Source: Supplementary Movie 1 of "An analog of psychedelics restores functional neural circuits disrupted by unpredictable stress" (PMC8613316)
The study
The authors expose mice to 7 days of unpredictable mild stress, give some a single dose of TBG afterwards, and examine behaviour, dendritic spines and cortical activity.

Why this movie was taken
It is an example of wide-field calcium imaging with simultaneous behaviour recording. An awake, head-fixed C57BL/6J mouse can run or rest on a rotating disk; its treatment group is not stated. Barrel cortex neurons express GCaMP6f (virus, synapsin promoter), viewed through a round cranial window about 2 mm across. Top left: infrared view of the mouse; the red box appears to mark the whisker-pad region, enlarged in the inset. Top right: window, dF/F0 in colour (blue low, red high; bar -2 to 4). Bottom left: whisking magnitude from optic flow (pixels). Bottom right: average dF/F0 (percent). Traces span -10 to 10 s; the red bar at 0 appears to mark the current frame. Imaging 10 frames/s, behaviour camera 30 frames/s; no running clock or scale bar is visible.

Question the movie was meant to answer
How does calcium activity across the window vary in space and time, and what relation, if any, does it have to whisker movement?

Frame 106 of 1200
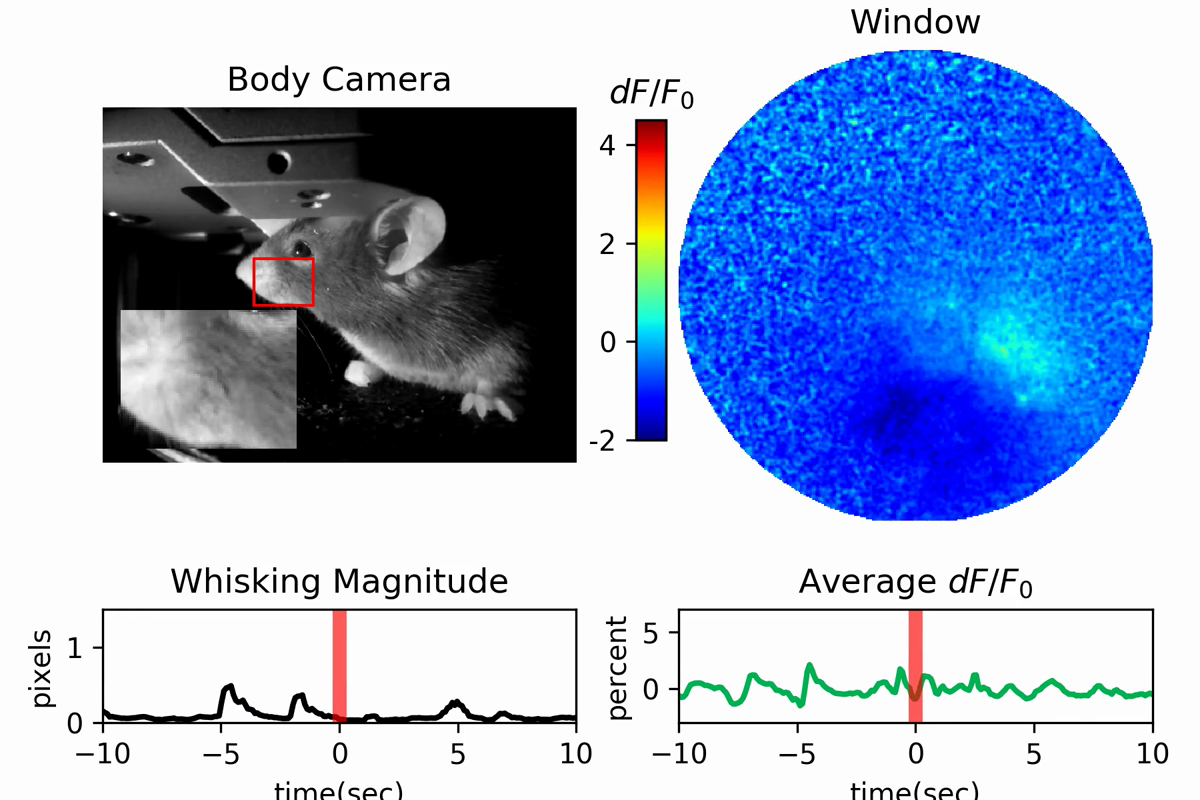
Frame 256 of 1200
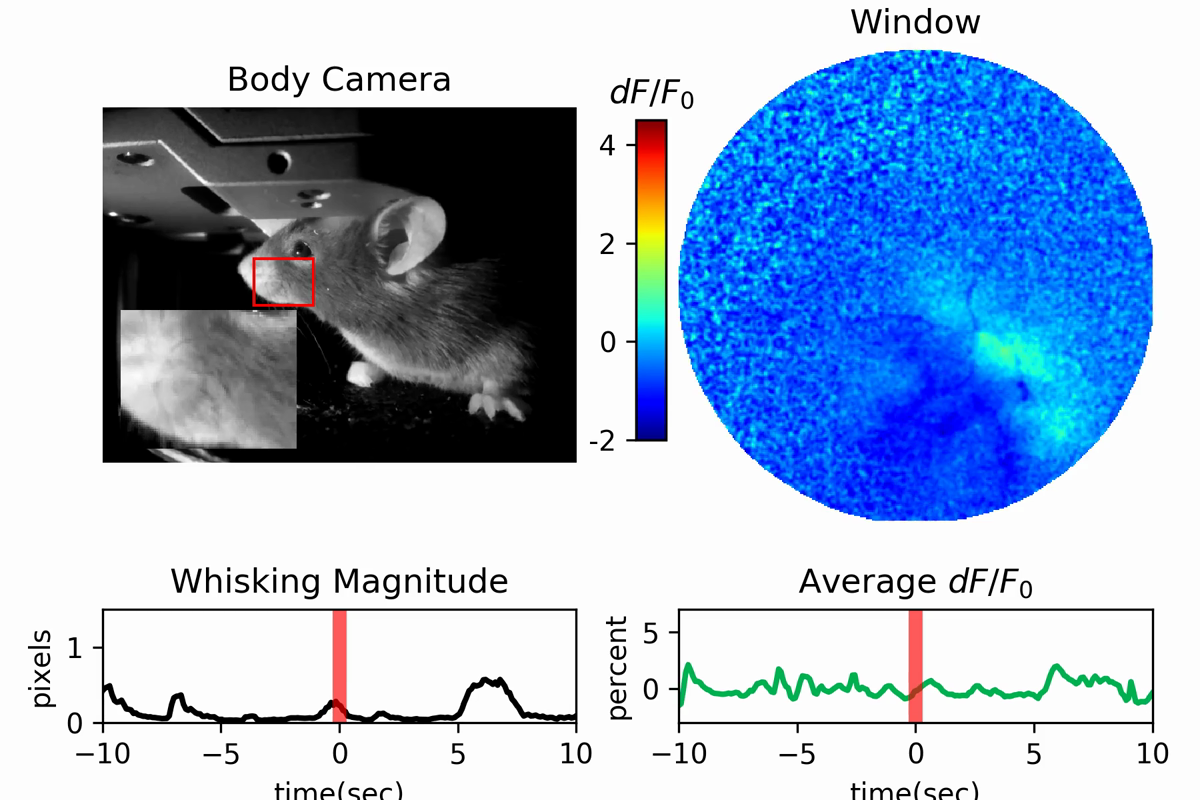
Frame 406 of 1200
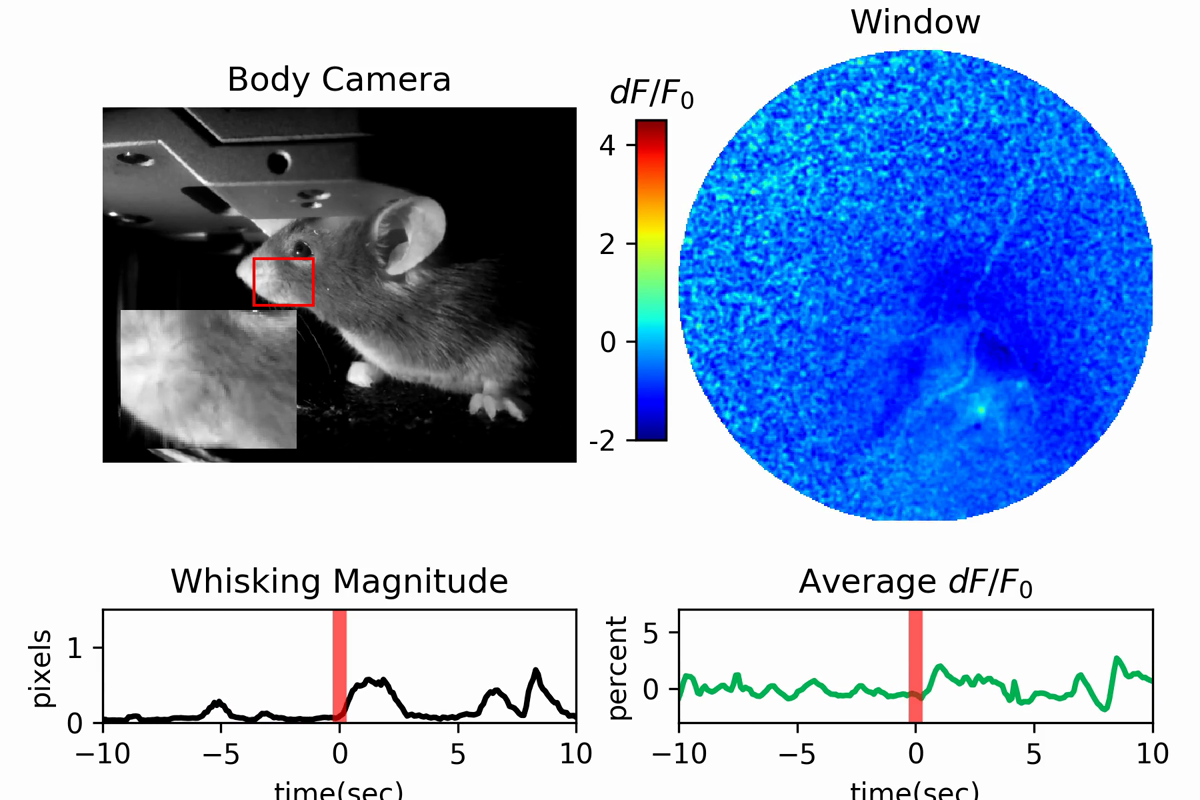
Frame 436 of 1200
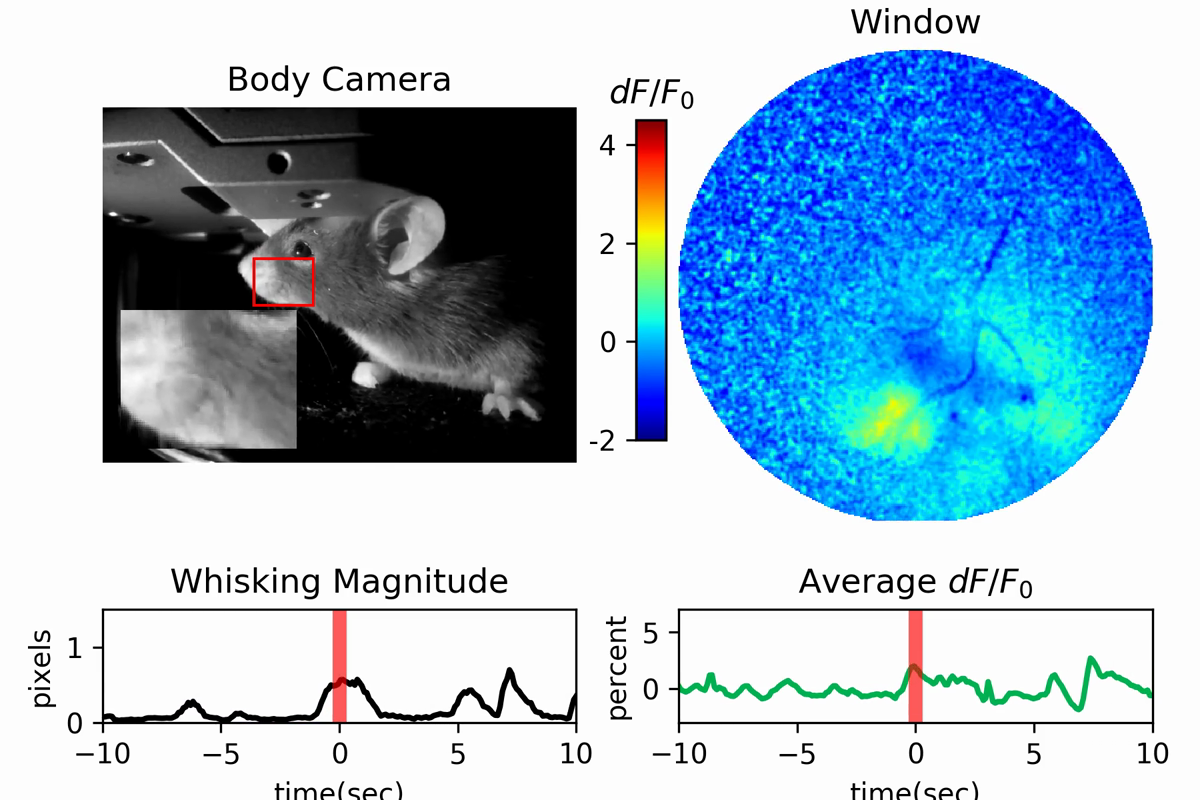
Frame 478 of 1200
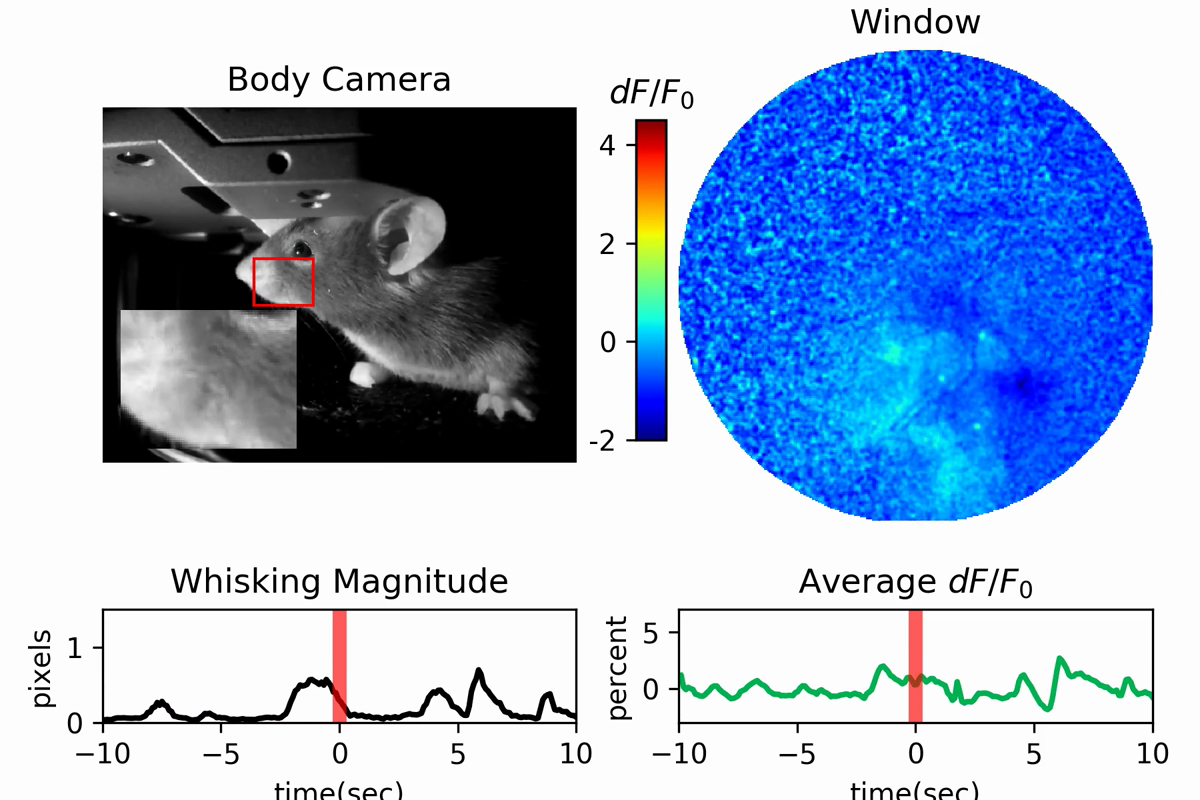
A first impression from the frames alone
One spatial pattern, side flank high and lower edge low, recurs as the window mean turns upward, with or without whisking. Frames 106, 256, 595 and 931 show closely similar maps: a band or focus on the side flank above a depressed lower region. In each the mean is low or only beginning to rise, and it peaks within about 1 s. Frame 106 comes at rest, 256 and 595 with small bouts, and 931 just before a jerk. This suggests a preferred starting phase of a cortical sequence, such as a travelling event or entry from neighbouring cortex, which movement can join but does not define. Four matches picked by eye could still be selective.

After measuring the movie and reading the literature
A recurring cortical map, only loosely tied to rises
In 40 seconds of one awake mouse, the same bright-flank, dark-lower-edge map of cortical activity returned 13 times and its opposite 9 times, but outside the hand-picked examples rises began with the flank no more often than with the lower edge (6 of 13 each), and no fixed sequence followed.

What would most support the first reader's idea came out against it. If the flank were a preferred starting point, rises other than the four picked by eye should begin there. They do so in 6 of 13, exactly as often as at the lower edge. Replication in other animals could not be tested, because this is the only movie.

The map itself is real. Samples at 105, 255 and 593 agree at r 0.64 to 0.90; the sample behind frame 931 does not, at 0.05 to 0.42. The best match exceeds matched smooth noise (99.9th percentile 0.83). Likeness is common in this movie for a simple reason: the map is nearly the first principal component, which carries 40% of the spatial variance. Activity visits this pole in 13 episodes and the opposite pole in 9.

Its tie to upturns is loose. With templates left out, 5 of 11 troughs of the plotted mean have a match within half a second, against 22% of windows (p=0.016), but p ranges from 0.003 to 0.22 with the trough threshold, and a score-based version gives 0.13. At equal level, rising and falling moments do not differ for the plotted trace (p=0.80) and differ marginally for the map mean (p=0.049). Once level and slope are known, the map predicts nothing more. Planted locking to 9 of 11 troughs was always found, to 5 of 11 in about half of runs, so a mild bias is possible but a rule is not.

No common sequence follows. After 105 activity moves to the upper centre, after 255 it stays on the flank, after 593 it runs down the right edge, and after 929 a lower-right focus grows. Over eight matches, similarity falls from 0.82 to zero in 0.3 s. The reader was right that movement does not define the map: 4 of 13 episodes coincide with whisking, about the base rate.

Two cautions concern the display. The plotted mean lags the map by about 0.2 s, and two of the cited 'low' frames are average by the map's own signal. The source used pySEAS, whose developers remove the global mean before decomposition, so dark areas need not be true suppression. Neural origin and circuit cause are untested.

The source paper analyses the field mean and pixel-wise whisking correlation; the Fig. S5 image could not be displayed. Recurring motifs in awake mouse cortex are known. In this one animal, over 40 seconds, this is best read as an ordinary dominant mode.

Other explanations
1) Flank as a favoured, non-exclusive starting site. For: 8 of 14 troughs of the plotted trace are hits with templates included, 5 of 11 without. Against: flank largest in 6 of 13 held-out rises, the same as the lower edge (p=0.40); brightest early focus inside the flank box in 3 of 13 (p=0.33); flank-to-lower lag asymmetry p=0.21; the largest trace rise among the detected troughs (645) is not flank-first. About 12%.
2) Fixed travelling sequence. Against: after 105 activity goes to the upper centre, after 255 it stays on the flank, after 593 it runs down the right edge, after 929 a lower-right focus grows. The 8 hits correlate at 0.26 by 0.2 s (still above random times, p=0.008) and 0.00 by 0.3 s (p=0.40). About 3%.
3) Processing artefact. The pySEAS developers subtract the global mean before ICA and advise a 0.5 Hz high-pass before adding it back; the source states pySEAS but, in the passages read, not this step. It could deepen dark areas and make the map lead the trace; it would not by itself create a localised flank focus. About 8% as the main cause.
4) Chance matching of smooth noise. The 0.90 exceeds the 99.9th percentile of matched noise, though 0.64 and 0.74 do not, and choice by eye inflates all three. About 2%.

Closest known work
Nearest: PMC5328594 (opened, passages). Spontaneous mesoscale calcium activity in awake and anaesthetised mice contains recurring motifs, including barrel-linked maps. Same: stimulus-free recurring maps. Differs: whole cortex, no phase relation to a local mean. Left as new here: only the sub-areal map within one 2 mm window and its loose tie to low mean.
PMC10015011 (opened, passages): more local sources, sinks and saddles in awake mouse cortex, and SVD modes; voltage imaging of hemispheres.
PMC8385384 (opened, passages): flow portraits of spontaneous adult widefield calcium with movement bouts; a method, whole cortex.
PMC10174627 (opened, passages): the pySEAS method, relevant to the artefact rival.
PMC6510533 and PMC8632658 (opened, passages): ongoing fluctuations, and barrel cortex imaging; neither reports this pattern in the passages read.
PMC7835516 (not opened, abstract): anaesthetised rat burst suppression starts at a variable focus and spreads variably. Mohajerani 2013 was seen only as a citation.

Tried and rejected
Flank as the usual first region: 9 of 17 (p=0.16), held out 6 of 13 (p=0.40); early focus in the flank box 5 of 17 (p=0.14), held out 3 of 13 (p=0.33). Flank minus other regions: p=0.027 all, 0.059 held out. Fixed sequence: maps unrelated by 0.3 s; the six non-matching troughs were, if anything, more alike then (r 0.28). Flank leading lower edge: asymmetry 0.92, bootstrap interval -0.66 to 2.75, p=0.21. Per-trough template score: with template samples (not their whole neighbourhood) out, p ran from 0.02 to 0.47 over twelve variants. Independent prediction of the rise: p=0.52. Opposite polarity at troughs: not enriched (p=0.32). Positive control: planting the map in 5, 7 and 9 of 11 troughs was detected in 55%, 77% and 100% of runs, so universal locking is excluded but a modest bias could be missed. First extraction was faulty (cropped circle, axis lines) and redone. No correction for the many variants, so p of 0.02-0.05 is weak. Not runnable: more animals, faster or wider imaging, a non-calcium control channel, unfiltered data.

